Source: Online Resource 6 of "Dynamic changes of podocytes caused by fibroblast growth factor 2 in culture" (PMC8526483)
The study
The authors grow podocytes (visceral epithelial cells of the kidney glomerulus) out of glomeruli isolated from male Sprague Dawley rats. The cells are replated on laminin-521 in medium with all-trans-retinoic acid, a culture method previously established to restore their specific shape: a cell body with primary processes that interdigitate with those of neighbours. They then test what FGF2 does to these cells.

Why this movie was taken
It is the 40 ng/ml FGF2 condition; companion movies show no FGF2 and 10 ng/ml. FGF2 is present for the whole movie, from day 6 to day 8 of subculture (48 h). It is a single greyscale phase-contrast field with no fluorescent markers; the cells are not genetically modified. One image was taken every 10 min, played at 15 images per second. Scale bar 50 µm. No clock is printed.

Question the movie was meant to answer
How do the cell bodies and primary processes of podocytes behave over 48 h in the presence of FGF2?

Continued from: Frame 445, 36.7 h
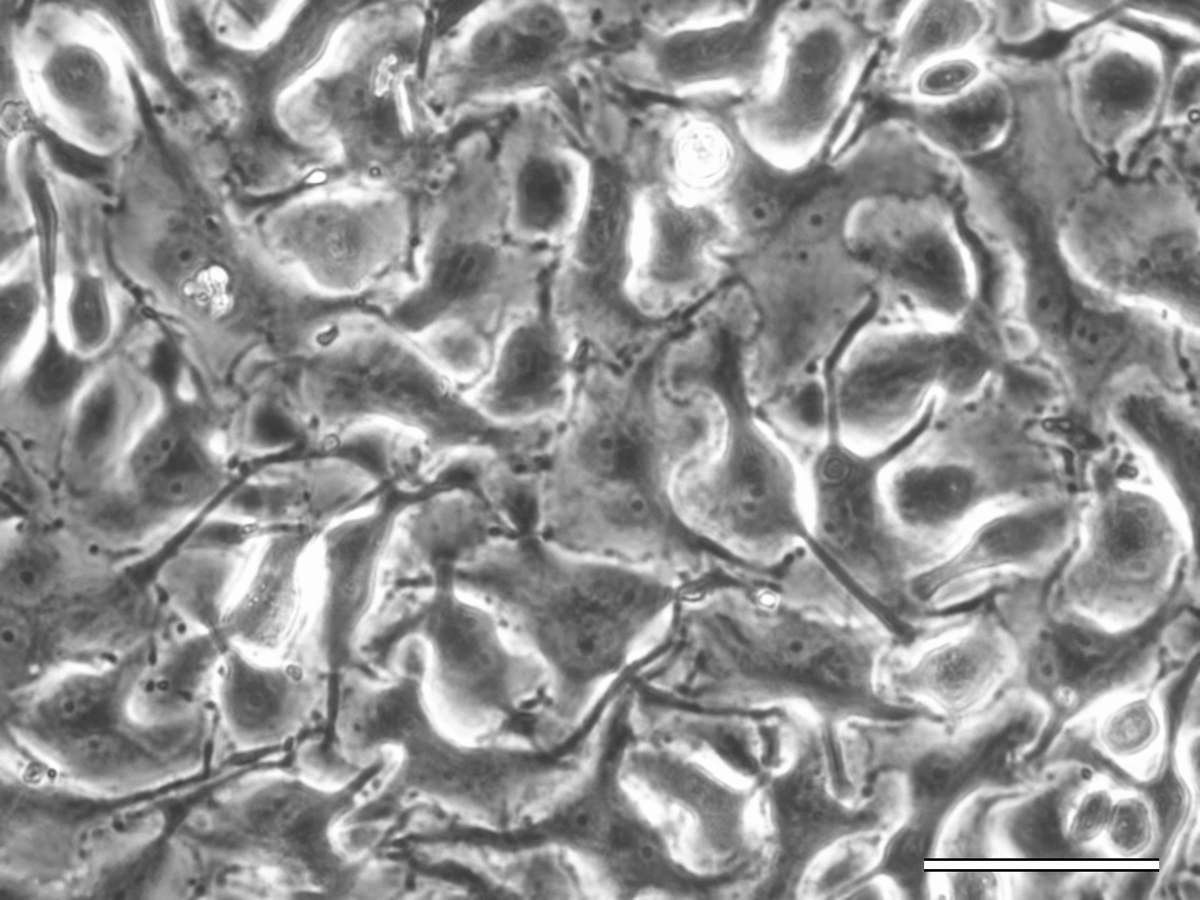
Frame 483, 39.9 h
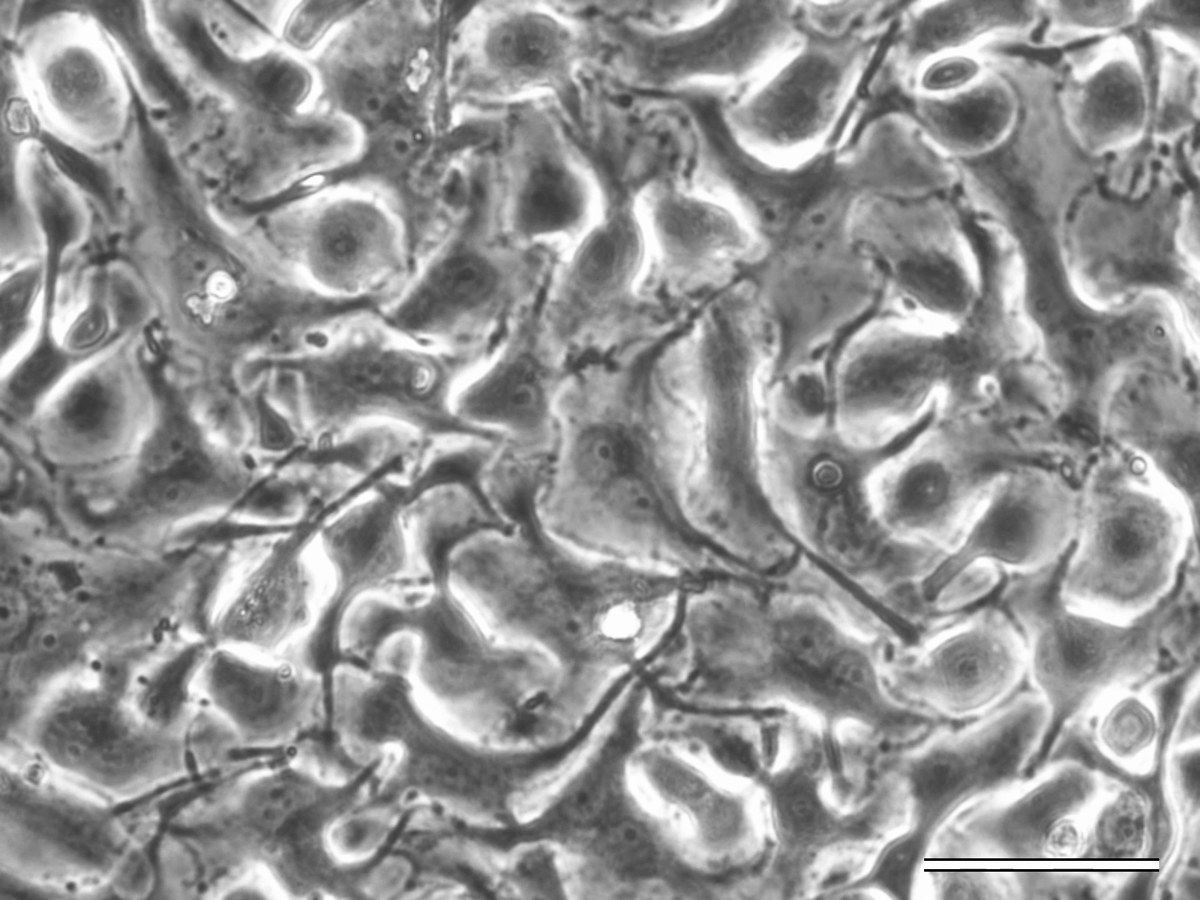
Several podocytes now open narrow necks into broader cytoplasm while others gather into steep-sided bodies. Right of centre, the cell that had narrowed upward unfolds its hooked left lobe from about 37.8 h and becomes a broad band by 39.4 h, yet keeps its long lower process. That process is probably anchored more stably than the neck. Its right neighbour, carrying two upward arms, loses its bright margins and flattens.

Above the centre, flat cytoplasm gathers into an oval body, mainly after 38.8 h, and the notched cell becomes a smooth wedge. The striated cell at the left tapers into a new oblique process, while the nearby process that appeared at 36.7 h loses its lower half between about 38.4 and 39.9 h and keeps its upper half, so it is being withdrawn or thinned from its free end. Local tension and adhesion could explain both.

The bright sphere is last seen at 37.1 h, still about 25 µm inside the upper margin, and is gone in the next image, so it probably lifted off or was swept away, as expected of an unattached cell. A bright body appears below the centre by 39.9 h; whether it is the same one is uncertain.

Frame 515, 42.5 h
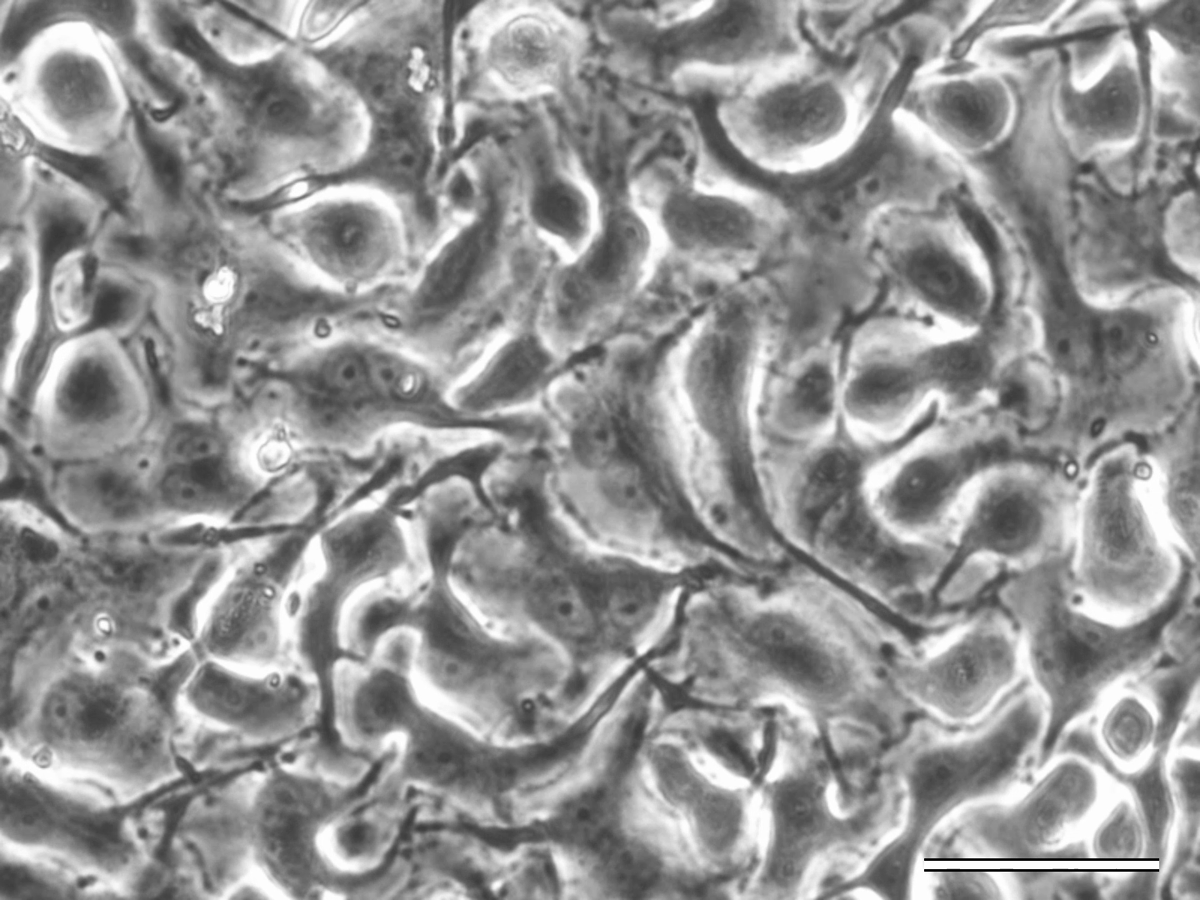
One small cell or cytoplasmic fragment at the left now loses its grip on the layer, while the podocytes around it keep theirs. A dark wedge among the processes draws into a keyhole shape by 41.2 h, then a bright sphere only about 6-7 µm across by 42.1 h, with a knob and an irregular surface. Contraction with loss of adhesion would explain this; its small size and blebbed surface favour a dying cell or shed fragment over mitosis, though no death marker is available. It may also show how loose bright bodies arise. The one below the centre is gone by 40.3 h, as expected of something unattached.

Among the attached podocytes, a cell at the upper margin rounds into a ringed dome around 42 h. At the far right, an oval cell gradually becomes pear-shaped, and its left neighbour thins a blunt arm into a slender primary process. The long process right of centre persists, again apparently well anchored.

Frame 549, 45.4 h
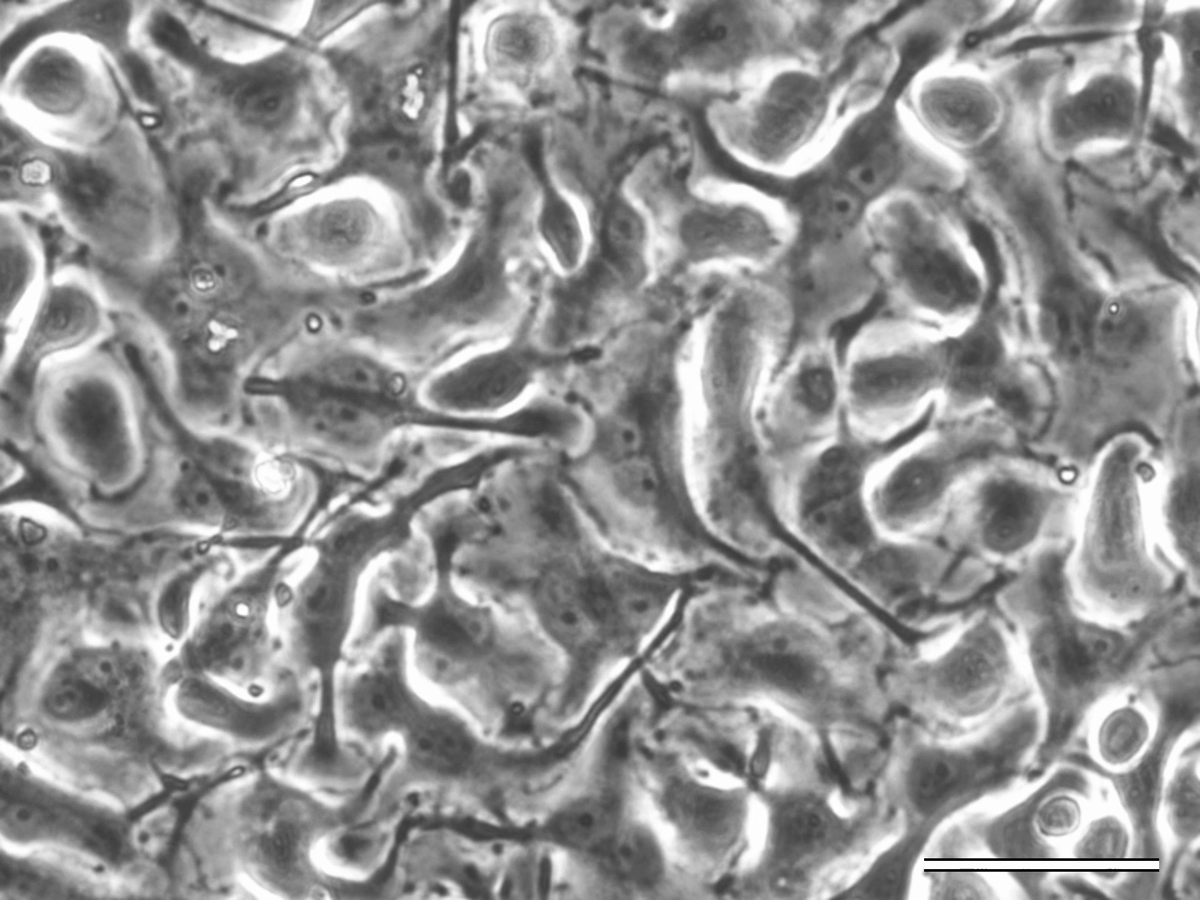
Podocytes at the left and left of centre gather cytoplasm into primary processes, while others flatten. Left of centre, a broad, flat cell develops a dark shaft along its length from about 43.9 h; by 45.4 h it runs between pale nucleus-like areas and ends in a blunt lobe. Its body hardly moves, so this is probably condensation around a cytoskeletal core, though a neighbour's overlying process could look similar. Just below, a band lengthens into a smoother, more continuous process, and its lower end narrows by 43.9 h into a stalk with a flared foot, probably held by adhesions to laminin or a neighbour.

At the far right, the pear-shaped cell becomes narrower, but its left neighbour loses its bright rim and its new slender process fades, so that process was short-lived. The long process right of centre endures.

The small knobbed sphere that drew itself out of the layer stays bright and irregular, so it has neither respread nor burst. A different bright body, lying farther up beside a three-lobed particle, dims abruptly between about 45.0 and 45.4 h and leaves a faint vesicle. Lysis would suit a dying cell or fragment, but detachment remains possible.

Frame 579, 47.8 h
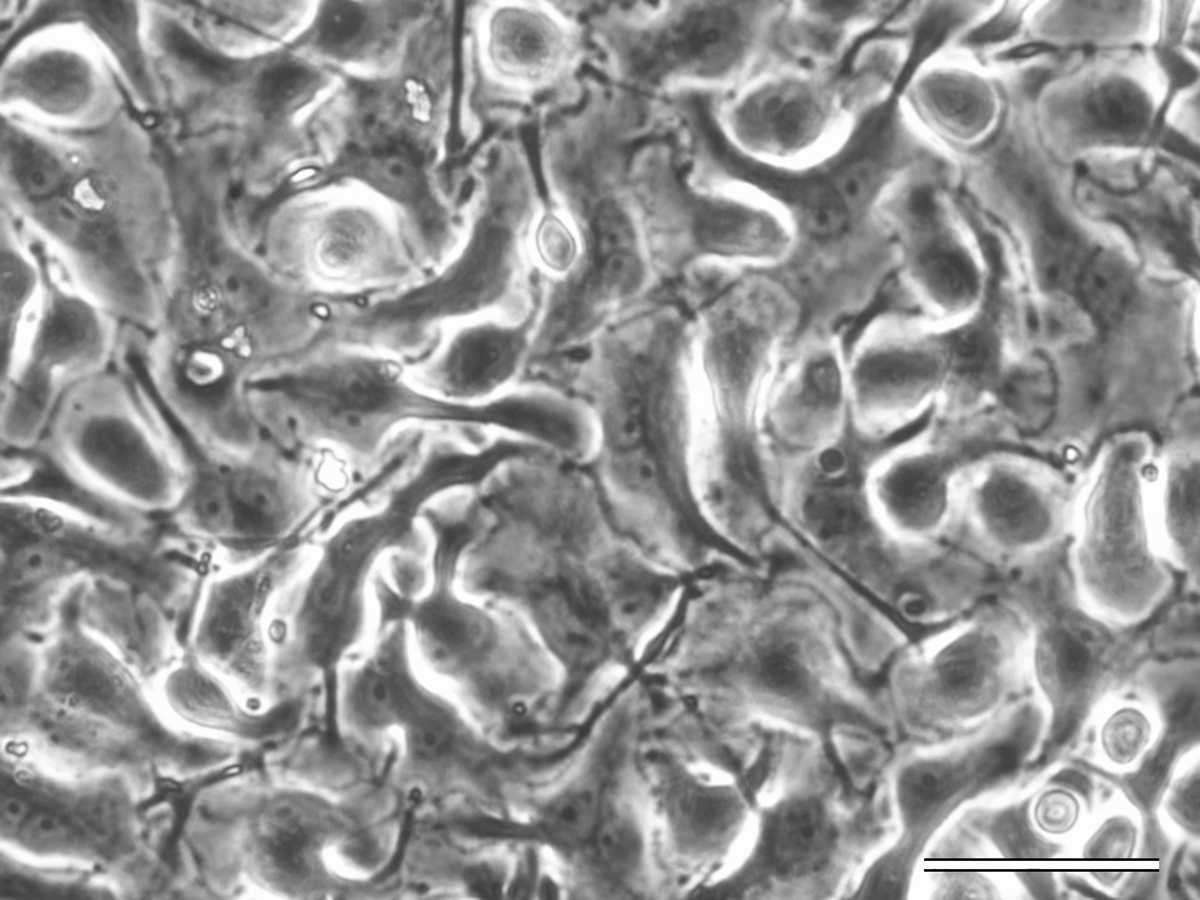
The podocytes are still rebuilding as the recording nears its end. Left of centre, the flat cell with the new dark shaft draws more cytoplasm around it, so by 47.8 h the shaft's left half is a tapered, spindle-shaped body containing nucleus-like structures. That favours condensation of the cell's own cytoplasm over the overlying neighbour I considered. Just below, the stalk thins and loses its flared foot, so that attachment was temporary.

Above the centre, a small spindle-shaped body shrinks into a bright, ringed bulb from about 47 h, still tethered by its upper process; contraction with weakened adhesion, or early death, could explain it. Right of centre, two neighbouring bodies become separate, steep-sided ovals; both were already present, so this is not division.

The long process right of centre persists. Across two days in FGF2 the layer stays attached, but it has lost about half of its total process length, nearly all of it in short branches and mostly between about 4 and 27 h; since then bodies and remaining processes have kept remodelling reversibly. Companion fields without FGF2 or with 10 ng/ml keep almost all of theirs, so the loss probably reflects the high dose rather than time in culture.

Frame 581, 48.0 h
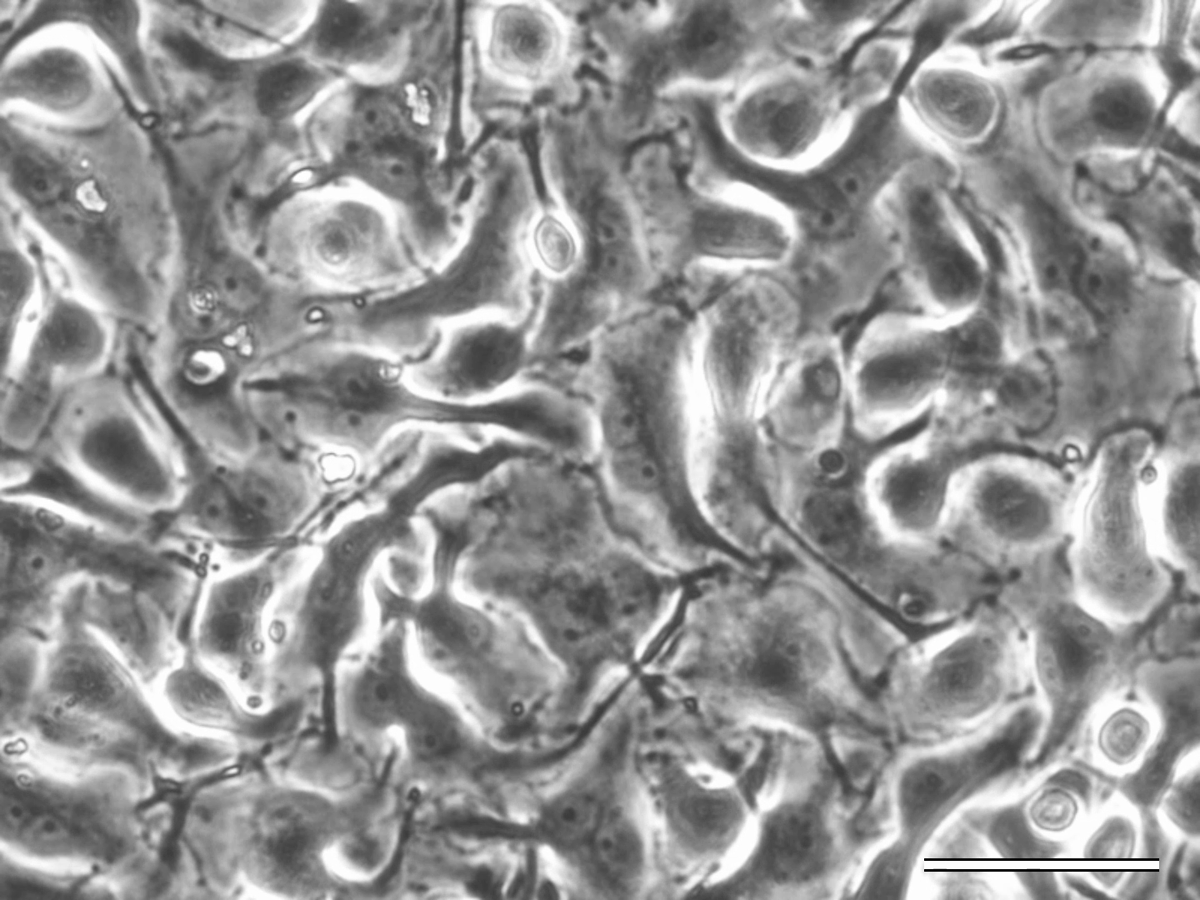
The podocytes change little in these last minutes, as expected when most bodies and processes here remodel over hours. The clearest shift is in the flat cell left of centre that built a dark shaft: its blunt end loses much of its bright rim and blends into neighbouring cytoplasm, so this tip is probably lowering and spreading while the shaft itself stays condensed. The two parts of one cell again behave differently, perhaps through a local drop in cortical tension or new adhesion at the tip. Above and to the right, a rounded lobe becomes squarer with a straighter lower edge, consistent with tension between adhesions.

The small ringed bulb neither shrinks further nor detaches, so early death remains unproven. The long process right of centre persists to the end. The layer thus finishes attached but no longer interdigitated, with smooth bodies and a few long processes in place of the folded short branches. The companion fields without FGF2 and with 10 ng/ml still interlock at this age, which points to 40 ng/ml FGF2 as the cause, within the limits of one field each.

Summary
Podocytes hold their shape by balancing adhesion to laminin and neighbours against cytoskeletal tension. At 0 h they formed a crowded layer of primary processes with deeply folded, interdigitating short branches. In 40 ng/ml FGF2 this interdigitation was lost. Total process length held for about 4 h, fell by about a tenth by 10 h, a quarter by 16 h and 45% by 27 h, then levelled off at about half. The loss affected every quarter of the field. The comb at the lower left was gone by 25 h and the last folds of the lobed cell below the centre by 36.7 h.

Remodelling also sped up. The change per hour rose from about 2 h onward, was roughly three times higher by 18 h, and stayed high. Bodies rounded, spread and contracted within hours: one at the left domed by 10 h, flattened by 13 h and became lobed by 16 h. Processes thinned, returned or formed anew (18.4, 24, 31.8, 36.7, 45.4 h), probably through local changes in actomyosin tension and adhesion. By 48 h many cells were smooth ovals or broad, flat sheets with fewer, straighter processes. The layer stayed largely attached, and I saw no complete division.

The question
With FGF2 present, bodies reshape mostly in place; primary processes retract, thin, reappear and form over hours, while a few endure. The folded interdigitations largely disappear.

The movie answers the descriptive question clearly: 0, 18.4 and 27.1 h show the loss, 48.0 h the outcome. The companion movies supply the comparison. Without FGF2, branches also form and vanish, but total process length stays level and the hourly change stays at its slow starting pace; at 10 ng/ml both are nearly as steady. The cells are of the same culture age and were imaged at the same interval, so ageing or imaging stress is an unlikely explanation, and the response appears to need more than 10 ng/ml. Each condition is one field, so replicate fields are needed. Phase contrast cannot resolve slit diaphragms.

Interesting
First, the long process right of centre is recognisable at 0, 18.4, 27.1, 36.7 and 48.0 h while folds around it vanish. Primary processes contain microtubules and intermediate filaments, whereas foot processes rest on actin alone (PMC4598083), which could make short branches the vulnerable part. I am confident of the persistence, not its cause; live tubulin and paxillin labels, with low-dose nocodazole, would test this.

Second, some branches return along the same route. A side branch of the long vertical process at the lower left is continuous at 19.7 h, fragments by 21.5 h and is whole by 24 h; the shaft above the block-shaped cell loses only its upper end by 29.5 h and regains it by 31.8 h. A thin strand may remain as a track. I am moderately confident; a membrane label in sparse cells with confocal height measurements would separate thinning from regrowth.

Third, the cell that domed at the left later shows two nucleus-like discs about 15 µm apart (19.7–20.9 h). Rats given repeated FGF2 injections develop binucleate podocytes that fail to divide (PMC3624791), so nuclear division without cell division is possible here. The dome hid the nuclei, and overlapping cells could mislead. My confidence is low; DNA and membrane staining, with EdU labelling, would test it.

